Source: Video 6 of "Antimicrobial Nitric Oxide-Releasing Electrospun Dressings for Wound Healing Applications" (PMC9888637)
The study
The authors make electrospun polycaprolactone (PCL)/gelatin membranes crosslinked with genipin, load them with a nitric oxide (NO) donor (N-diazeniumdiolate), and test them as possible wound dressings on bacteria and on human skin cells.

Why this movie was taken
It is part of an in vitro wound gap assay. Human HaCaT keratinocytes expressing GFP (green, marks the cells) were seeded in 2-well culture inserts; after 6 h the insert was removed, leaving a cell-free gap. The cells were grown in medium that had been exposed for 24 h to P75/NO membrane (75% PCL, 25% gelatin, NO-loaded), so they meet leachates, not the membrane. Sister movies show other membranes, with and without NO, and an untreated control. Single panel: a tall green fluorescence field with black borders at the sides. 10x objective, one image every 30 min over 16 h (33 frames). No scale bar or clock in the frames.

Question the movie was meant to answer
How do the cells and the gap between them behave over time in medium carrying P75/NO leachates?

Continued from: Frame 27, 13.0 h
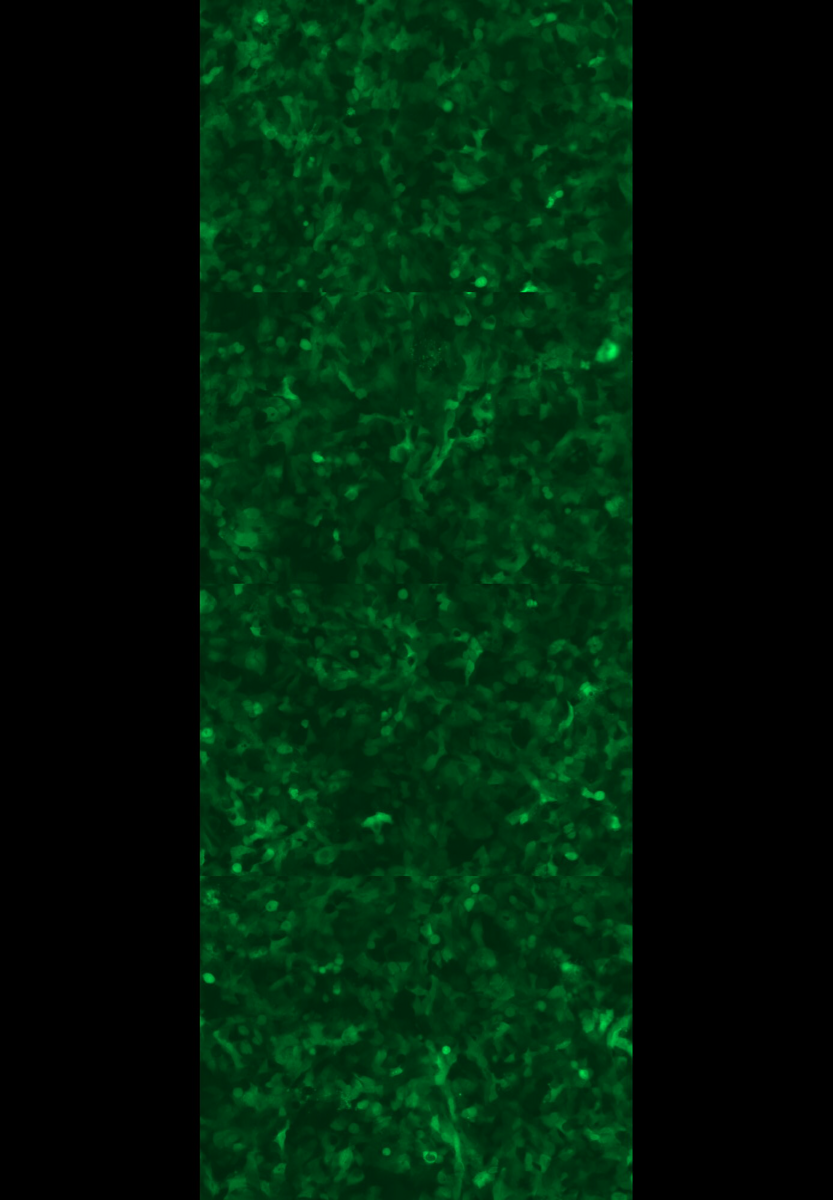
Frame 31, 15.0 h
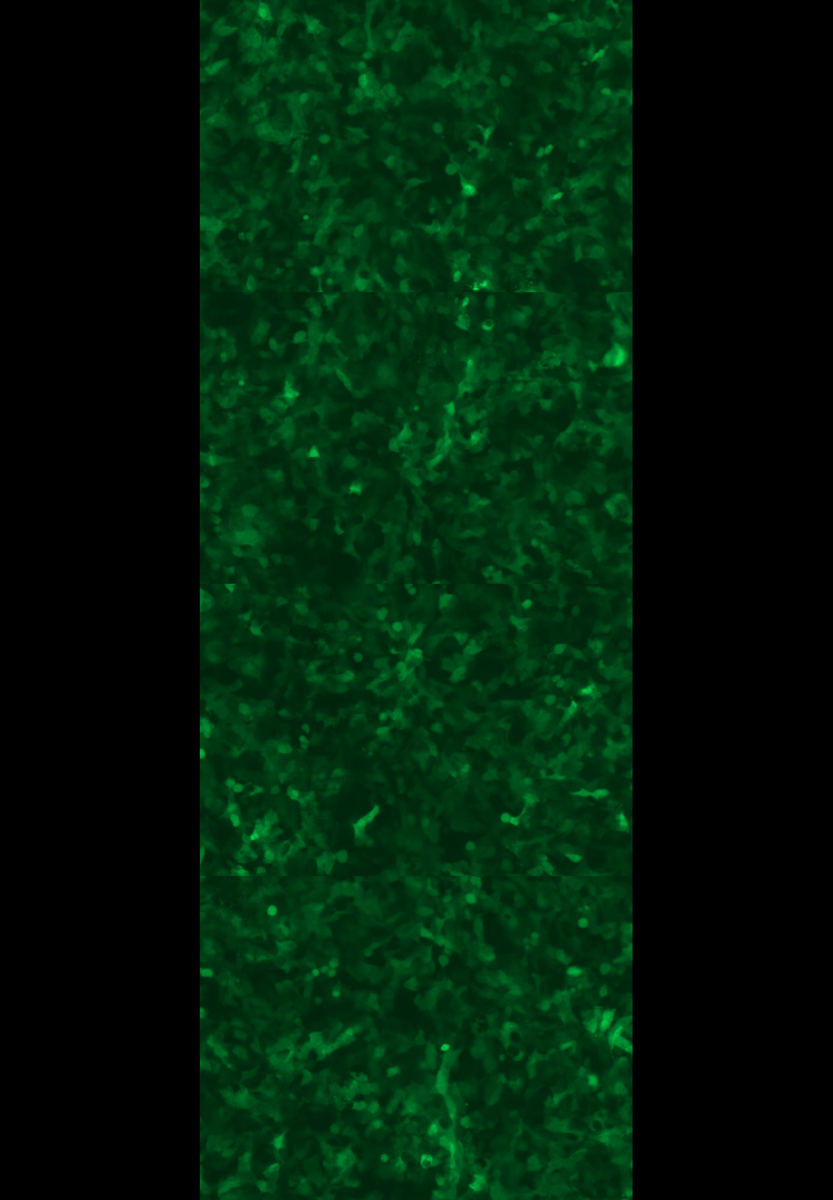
The keratinocyte sheet stays closed with little net travel, while its cells keep rearranging locally. A bright cell left of the seam straightens into a rod by 14.0 h, then swings toward the vertical by 15.0 h almost in place, so it can still rework its adhesions without a free edge to steer it. The elongated cells at the upper-middle seam shorten and broaden, probably as tension evens out and neighbours pack in; the strand low on the seam persists.

Turnover also continues. In the right sheet, a cell that is round at 14.5 h becomes two bodies by 15.0 h, and another higher up, round at 14.0 h, is a pair by 14.5 h; both are probably divisions. A round body lower in that sheet stays beside a tapered, tethered cell, so division is less certain there.

Cells are also lost. In the upper right sheet, at the site where bright bodies settled at 3.5 h, one cell begins to crumble at 14.0 h and is mostly specks by 15.0 h. Its neighbour rounds, shows two bright bodies at 14.5 h and is breaking up by 15.0 h, so that pair is better read as dying than dividing. Both fit apoptosis. No wide hole opens, which argues against delayed, widespread toxicity.

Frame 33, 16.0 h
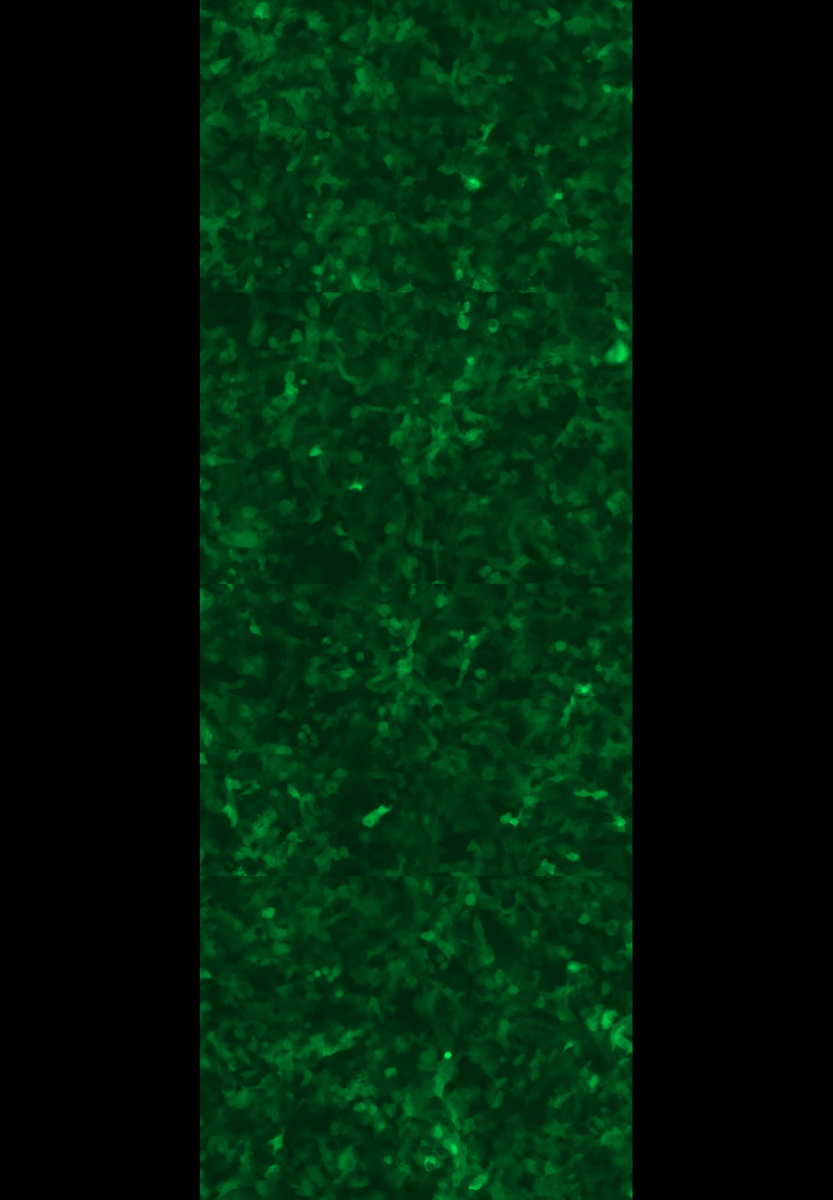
The keratinocytes end the recording as one closed sheet that goes nowhere as a whole while its cells keep reworking their shapes. The rod-shaped cell left of the seam shortens and thickens by 16.0 h almost in place, so its adhesions are probably still turning over, while a cell right of the seam stretches into a tapered spindle. The upper-middle seam cells spread into a branched cluster, probably as cells exchange neighbours, so that stretch is blending into the sheet. The strand low on the seam is still there at 16.0 h, about as bright against the sheet as at 15 h, so remodelling is uneven along the join.

In the upper right sheet, the neighbour of the crumbled cell is itself reduced to specks by 15.5 h, consistent with a second apoptotic death at that site. Higher in that sheet an elongated cell becomes compact by 15.5 h and stays so, consistent with mitotic entry or early death; low in the left sheet, a round cell flattens without resolving into daughters.

No hole reopens. Leachate-exposed cells thus closed the gap by about 9 h and kept it covered to 16 h, but whether NO changed that pace needs the sister movies.

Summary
Two sheets of GFP-expressing HaCaT keratinocytes treat the cell-free gap as a wound. In other work, open space prompts edge cells to push out actin-driven protrusions while cadherin junctions couple their followers; neither is labelled here. Both margins began advancing within 2 h and sped up until about 5–6 h: the gap narrowed by about 13% over 0–2 h, 25% over 2–4 h and 45% over 4–6 h. Cells well behind the edges moved about as fast as the fronts, so closure was collective rather than edge stretching alone. The sheets first touched between 6.5 and 7 h, split the gap into elongated openings and joined almost everywhere by 9 h. Narrowing from side to side favours crawling, with some zipping at the ends, over a dominant purse string. Movement then stopped from the seam outward: cells at the join halted by about 9.5 h, the farthest followers at 10.5–11 h, probably through crowding and contact inhibition. A slight outward drift followed on both sides and faded by about 13 h. Cells then reshaped locally; the upper-middle seam blended into the sheet, while a strand low on it persisted. Probable divisions occurred before and after closure, with several likely deaths, and no hole reopened by 16 h.

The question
Keratinocytes in P75/NO leachates advance from both sides, cover the gap in about 9 h and remain a closed sheet to 16 h. The movie answers this descriptive question clearly: the gap is wide at 0 h, clearly narrower at 4 h, essentially gone at 9 h and still covered at 13 and 16 h. It answers only partly whether the leachates are harmless: migration and probable division continue without widespread loss, but there is no viability marker, and subtle or later toxicity could be missed. It cannot show whether NO speeds or slows closure. Four sister movies, whose treatments are not labelled, close at roughly 9–13.5 h from gaps that start narrower or wider than this one; a verdict needs identified, replicate comparisons with untreated and P75-without-NO cells.

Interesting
1. The stop spreads backward from the seam over 1.5–2 h and is followed by a small outward recoil, a few percent of the distance the fronts covered. At least two sister movies show a similar late reversal, so it is probably a property of colliding sheets rather than of this leachate. I am sure of the backward-spreading stop, fairly sure of the recoil, which is patchy along the seam, and unsure of the cause; compression relaxing is my guess. Traction-force and monolayer-stress microscopy, with and without E-cadherin or α-catenin knockdown, would test it.

2. Elongated cells mark parts of the seam for hours, and the low strand is still present at 16 h. Coverage may precede full mechanical or barrier repair. The persistence is clear, the meaning speculative. Live E-cadherin, ZO-1 staining and a dye-permeability assay could test it.

3. Rounding does not predict fate here. The wedge-shaped cell at the right front rounds at 6 h, respreads as one body and fragments at 10–11 h, while its neighbour rounds at 9 h and splits at 10 h. Cells also probably divide after closure, and at least three fragment at 10–15.5 h without leaving a wide hole, so neighbours may cover losses. I am fairly sure of the fragmentation, moderately sure of several divisions. FUCCI, H2B and caspase-3 reporters, plus mitomycin C, would test this and show whether closure needs division.

